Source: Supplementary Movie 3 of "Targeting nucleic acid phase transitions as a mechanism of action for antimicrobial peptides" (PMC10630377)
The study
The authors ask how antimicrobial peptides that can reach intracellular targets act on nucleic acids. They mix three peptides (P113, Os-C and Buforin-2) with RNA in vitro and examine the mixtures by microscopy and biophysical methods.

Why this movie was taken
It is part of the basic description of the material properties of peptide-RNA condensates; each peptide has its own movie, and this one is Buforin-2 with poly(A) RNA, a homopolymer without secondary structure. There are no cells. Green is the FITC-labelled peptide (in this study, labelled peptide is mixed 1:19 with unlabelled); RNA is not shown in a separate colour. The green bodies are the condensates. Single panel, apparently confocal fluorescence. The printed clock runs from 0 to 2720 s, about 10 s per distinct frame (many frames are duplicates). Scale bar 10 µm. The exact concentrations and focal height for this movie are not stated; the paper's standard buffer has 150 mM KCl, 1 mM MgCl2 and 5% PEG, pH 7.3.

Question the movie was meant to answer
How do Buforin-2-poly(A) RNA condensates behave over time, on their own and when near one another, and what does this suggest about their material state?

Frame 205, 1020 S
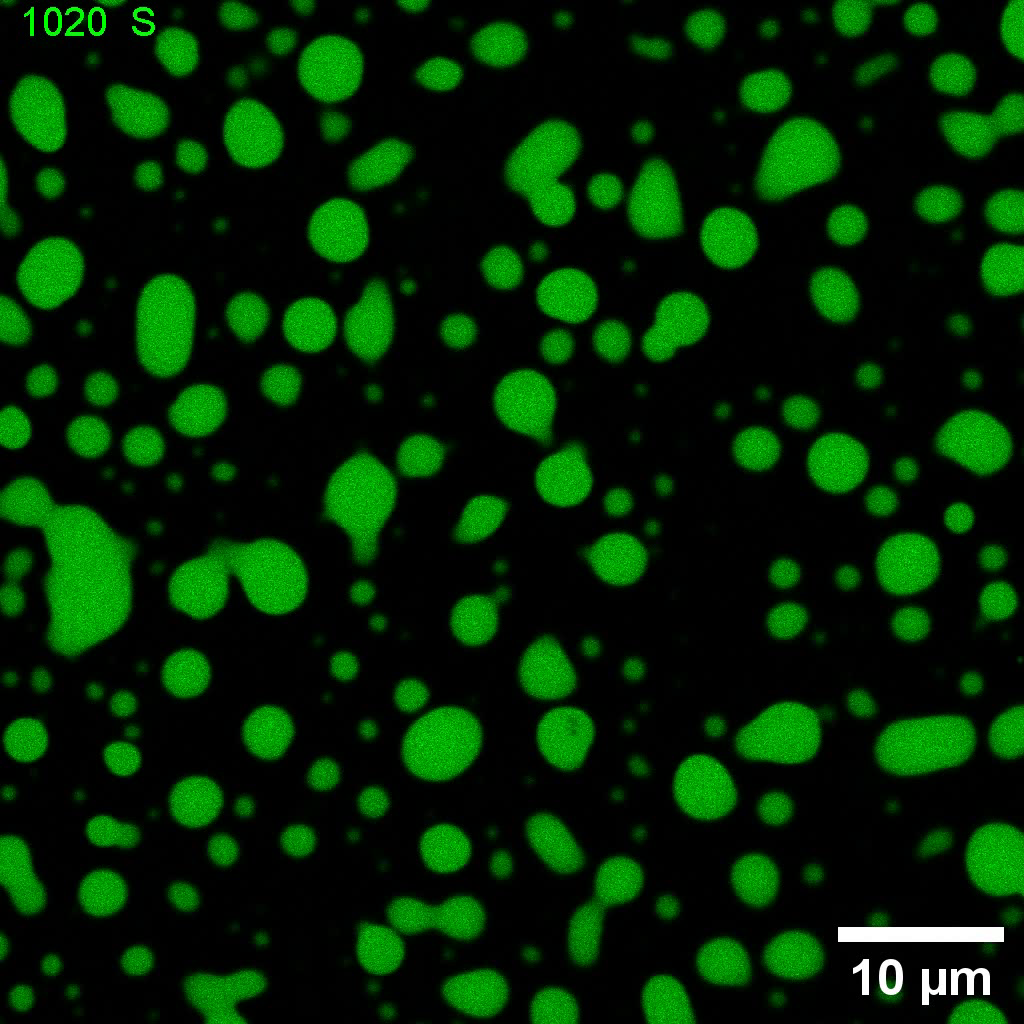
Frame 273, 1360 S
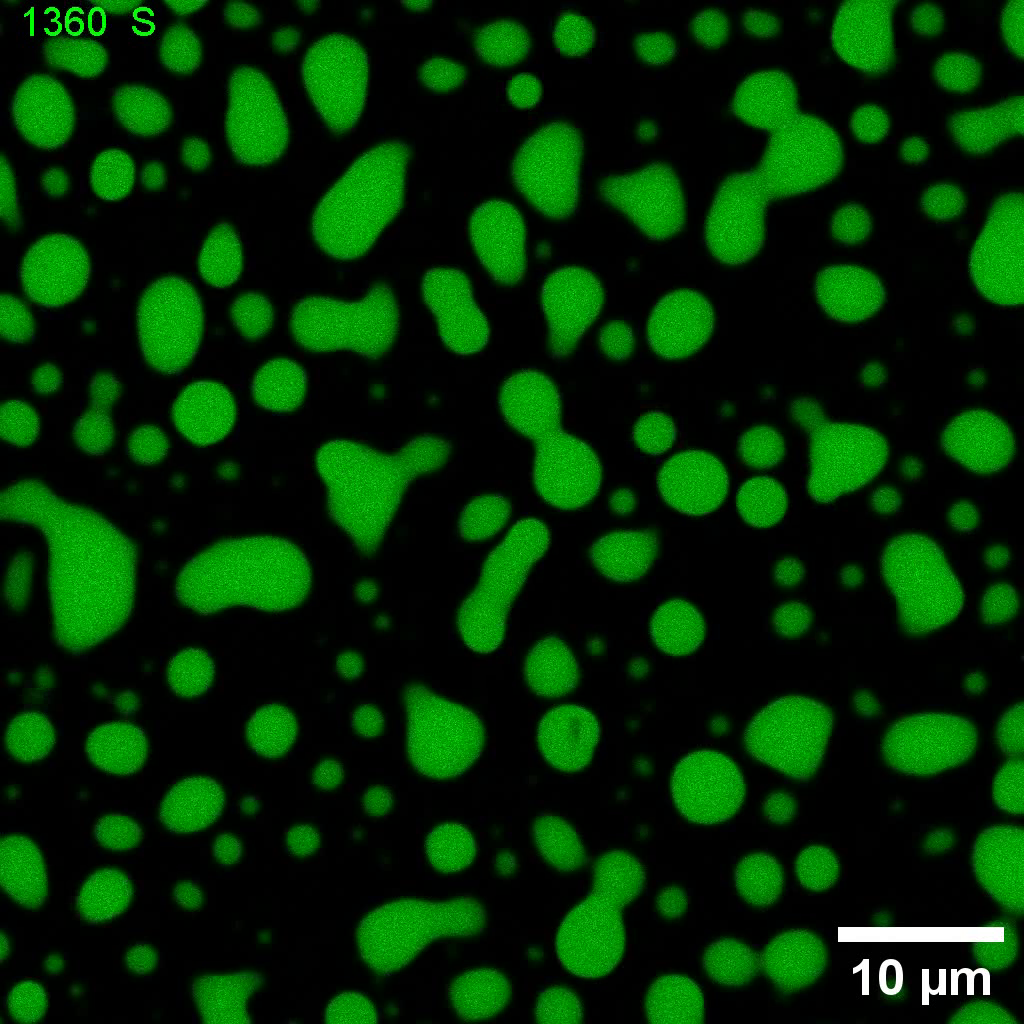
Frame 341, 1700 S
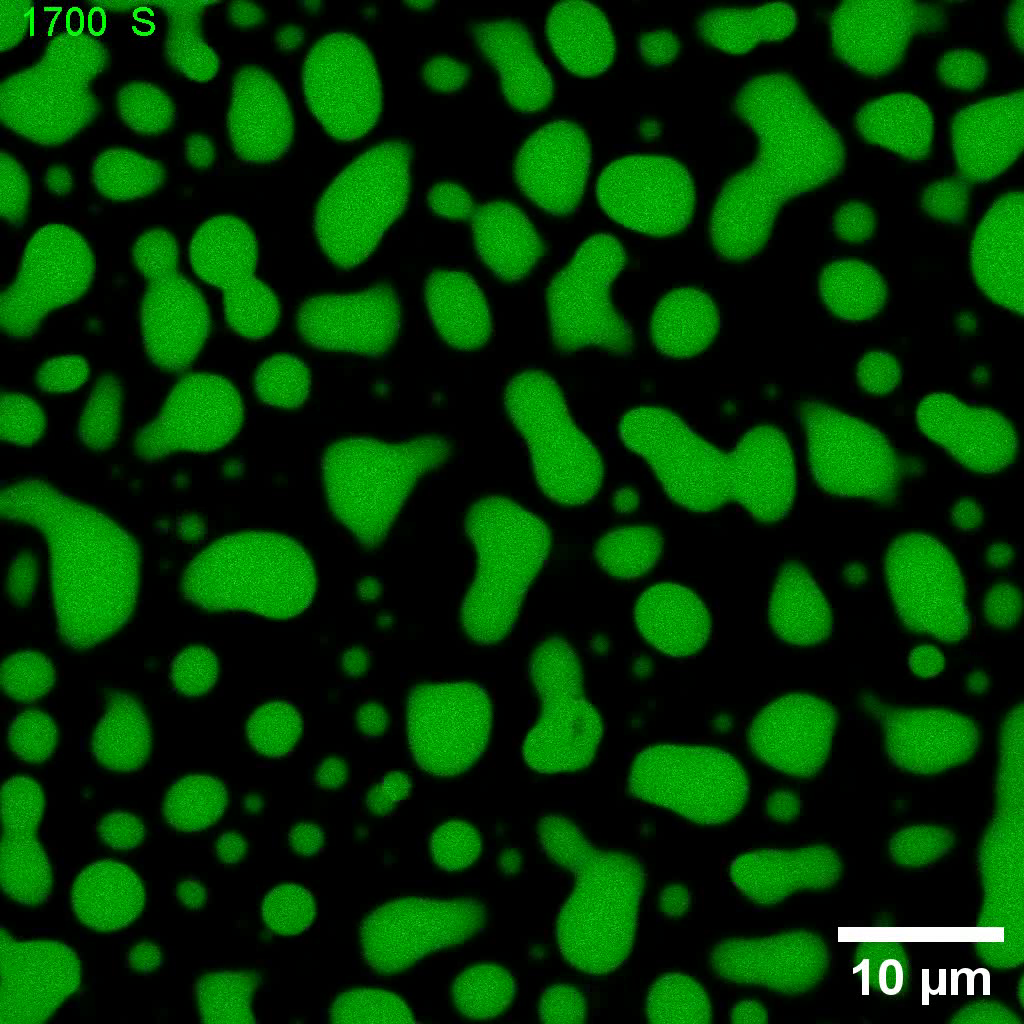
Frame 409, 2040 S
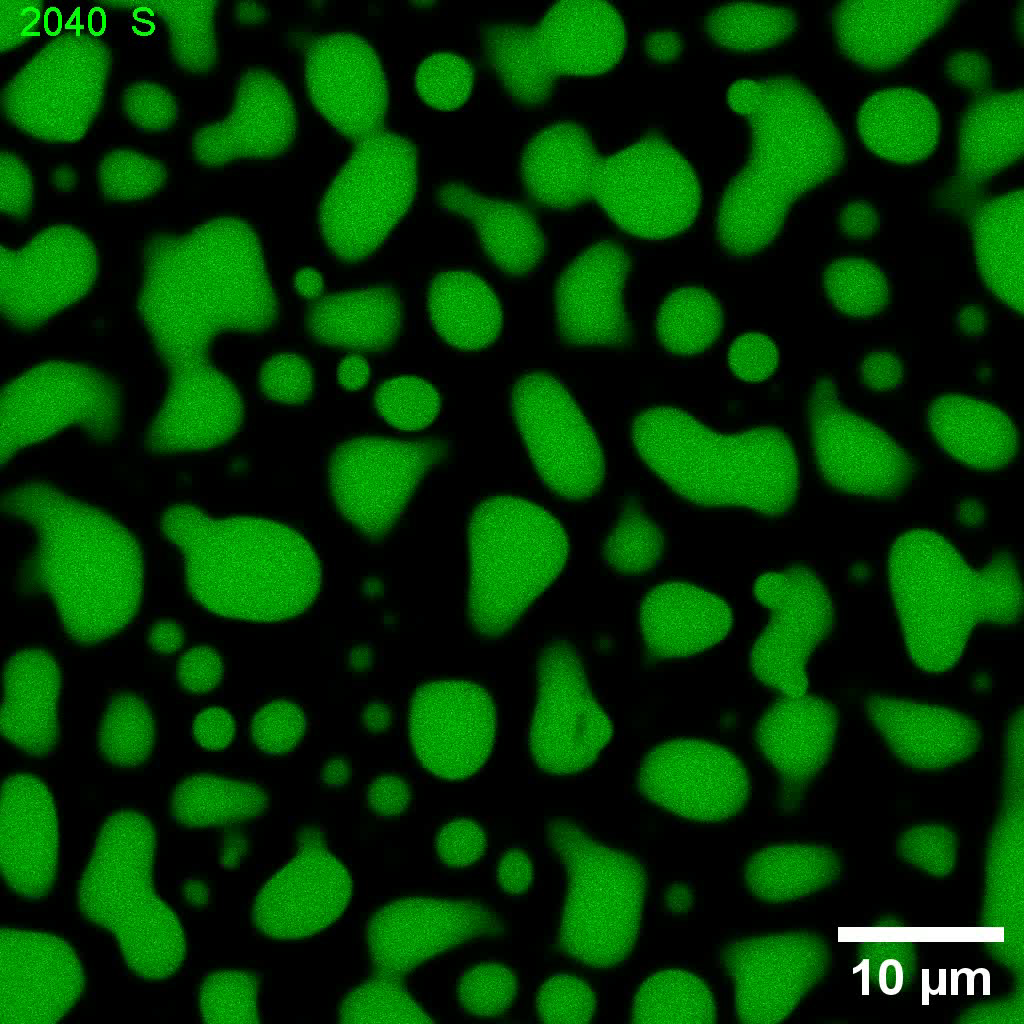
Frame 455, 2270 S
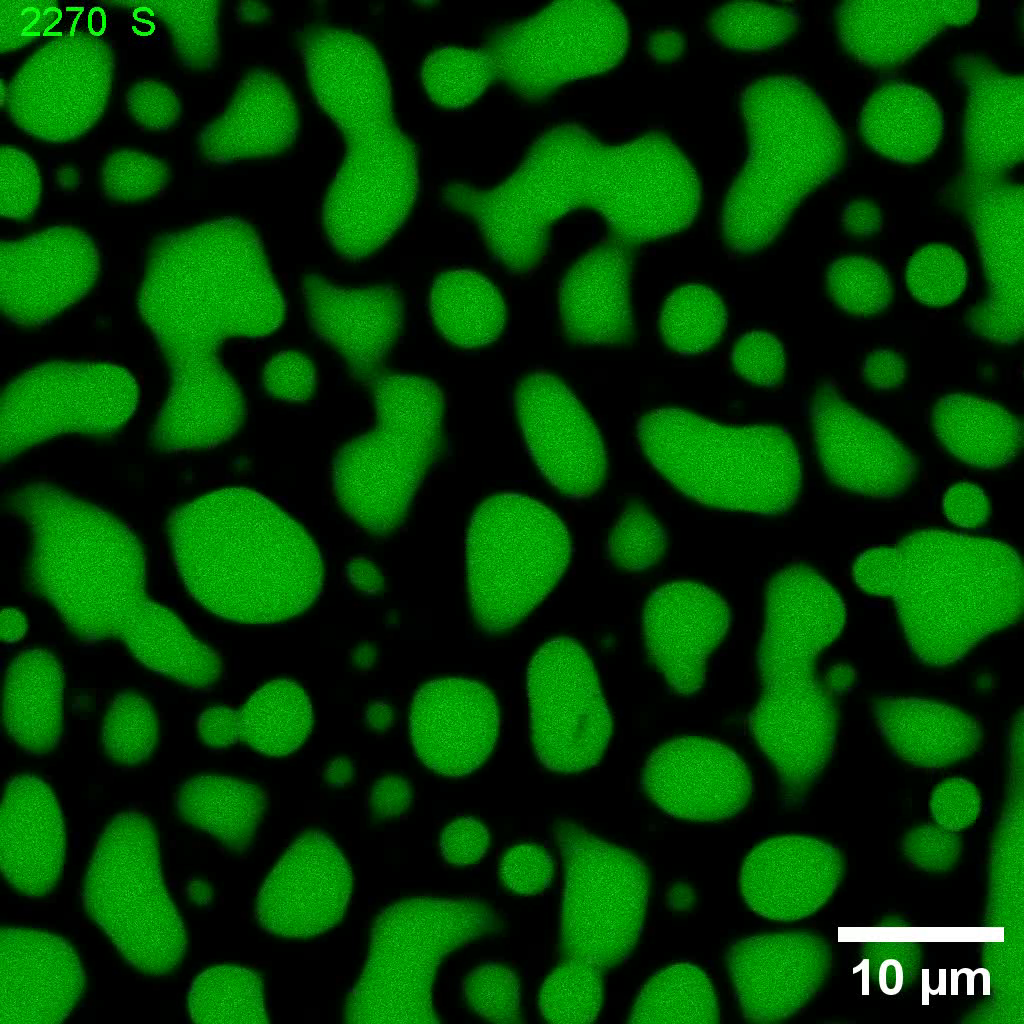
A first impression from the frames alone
One condensate keeps a dim internal pocket for about 30 minutes through several mergers. Seen: at about 930 s, after a small tailed resident grows into a larger round body, dim spots appear inside it. They become one small slit that is still there at 2720 s, at nearly the same place, although the host fuses with its upper neighbour and with newcomers. No other host in the sampled frames shows a comparable lasting pocket despite dozens of mergers. Known: a free dilute vacuole in a liquid should drift, round up, or be lost when the host is remodelled. Inference: the pocket is probably anchored to the glass (a non-wetted patch or trapped dilute solution). A peptide-poor, RNA-rich or particulate core would be more novel, because it would mean a second phase inside the condensate.

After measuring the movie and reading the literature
A stubborn dim slit inside one peptide–RNA droplet
In this movie one droplet, out of about 45 large ones at the end, keeps a dim internal slit for about 32 minutes after a fusion while its cross-section grows about fourfold; what the slit is made of, and whether it is held by the glass, the movie cannot show.

Not tested, and not testable here: what the slit is made of and whether it touches the glass. The movie has one colour and one focal plane, and there is no second Buforin-2 movie.

What is seen: Buforin-2 and poly(A) RNA droplets settle, stick and fuse. In one host below the field centre a dim spot appears at about 825 s and is still there at 2720 s. It is mostly 27-32% dimmer than its host and about 0.75 µm wide. The host's section grows about fourfold and takes in at least three more neighbours. A search for dim spots enclosed on all sides finds this one pocket in about 138 mergers of this movie, one lake in about 125 Os-C mergers, and none in about 45 P113 mergers. The Os-C lake filled in completely within about 200 s.

The birth is tied to one fusion. A newcomer touches at ~750 s and is absorbed; the later pocket site is bright, then dims. A dim notch by the rim comes just before, 0.4-0.6 µm away, so the pocket may have moved in from the seam. After drift correction it moves ~0.7 µm at first, then stays within 0.28 µm from f303 to f527. It lengthens to 2.2 µm during a fusion and shortens again.

What is inferred: a bleached patch would refill, as peptide recovers in 13 s. A free bubble should round up or close, as fusions relax in ~3 min (paper, P113) and the Os-C lake did. Something therefore seems to hold the slit. My leading reading, about 40%, is dilute solution enclosed at the seam and held near the glass; debris follows closely at about 32%. Four results speak against the leading reading: depth is only ~30%, contrast does not follow glass-bound residents (r=0.05), the pocket moved before it settled, and it happened once. Debris explains the rarity better but not the change of length. An RNA-rich or gelled phase is possible but unlikely: peptide and RNA match in Fig. 2a.

The paper's sections and figures on this experiment do not mention a pocket. The nearest paper, PMC9908939, already describes dilute droplets trapped in poly-rA condensates: many, round, mobile. RNA vacuoles can last days elsewhere (PMC13680278). What is left as new is one fixed, non-round pocket after a fusion, n=1: real, but of low weight without a z-stack, transmitted light and labelled RNA.

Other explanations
(a) Unlabelled solid particle, fibre or debris, brought by the newcomer or on the glass (~32%). For: single event in about 138 mergers, constant contrast, lasting, slow turn from +14 to -20 degrees, early movement then rest. Against: reversible length change 1.4 to 2.2 to 1.55 µm, though a tilting fibre could mimic it. Test needed: transmitted light; none exists.
(b) Free dilute vacuole, not held (~13%). For: trapped dilute droplets are known in poly-rA condensates (PMC9908939). Against: stays a slit for 30 min; the single Os-C lake closed in ~200 s. Buforin-2 relaxation time was not measured by me nor plotted in the paper.
(c) Peptide-poor, RNA-rich or gelled second phase (~8%). For: ~70% signal remains; gradual dimming. Against: 1 host only; peptide and RNA channels match in Fig. 2a, a different field.
(d) Optical artefact: bleach spot, dirt in the light path, focus, shadow (~7%). Against: FRAP half-time 13 s; it follows the sample better than the camera frame; no link to the focus proxy. A shadow from something under the host is not excluded.

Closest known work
Nearest, opened in passages: PMC9908939. Poly-rA/PEG condensates contain trapped dilute droplets, made by fast composition change. Same: poly(A), PEG, depleted interior. Differs: many round droplets that move, fuse and escape; made by cooling. It cites earlier vacuoles in peptide-RNA condensates, which I did not open. Left as new: one fixed, non-round pocket that appears at a fusion; n=1.
Opened in passages: PMC13680278, RNA-nanostar vacuoles stable for days, encoded by mutation; so long life alone is not new.
Abstracts only: PMC10275875, enzyme-driven vacuoles in DNA droplets; PMC4756681, electric-field vacuoles in polylysine-DNA; PMC7870978, biphasic protein-RNA condensates.
No paper found in my searches describes a pocket held in place after a fusion.

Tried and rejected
A check gave no output; its stricter enclosed-spot test was redone in a check. A check's looser detector gave many false sites (107, 72 and 35 in Buforin-2, Os-C and P113); all that I viewed, apart from the pocket and the Os-C lake, were necks, notches, rims or crevices, and a check's enclosure rule removes the rest. A check's drift was replaced by a check. One row of a check (1670 s) locked onto a notch; fixed in a check.
Changed on re-check: I had rejected a gap carried in from the seam, because the site was first bright. A check shows a dim minimum by the rim at f155-161, so this is open again; that minimum may also be just the edge of the notch. Reader's premise that a free vacuole should drift: not used. 'Persisted through several mergers' is kept: the left newcomer (~f331-341), the upper neighbour (from ~f285) and a top newcomer (~f421).

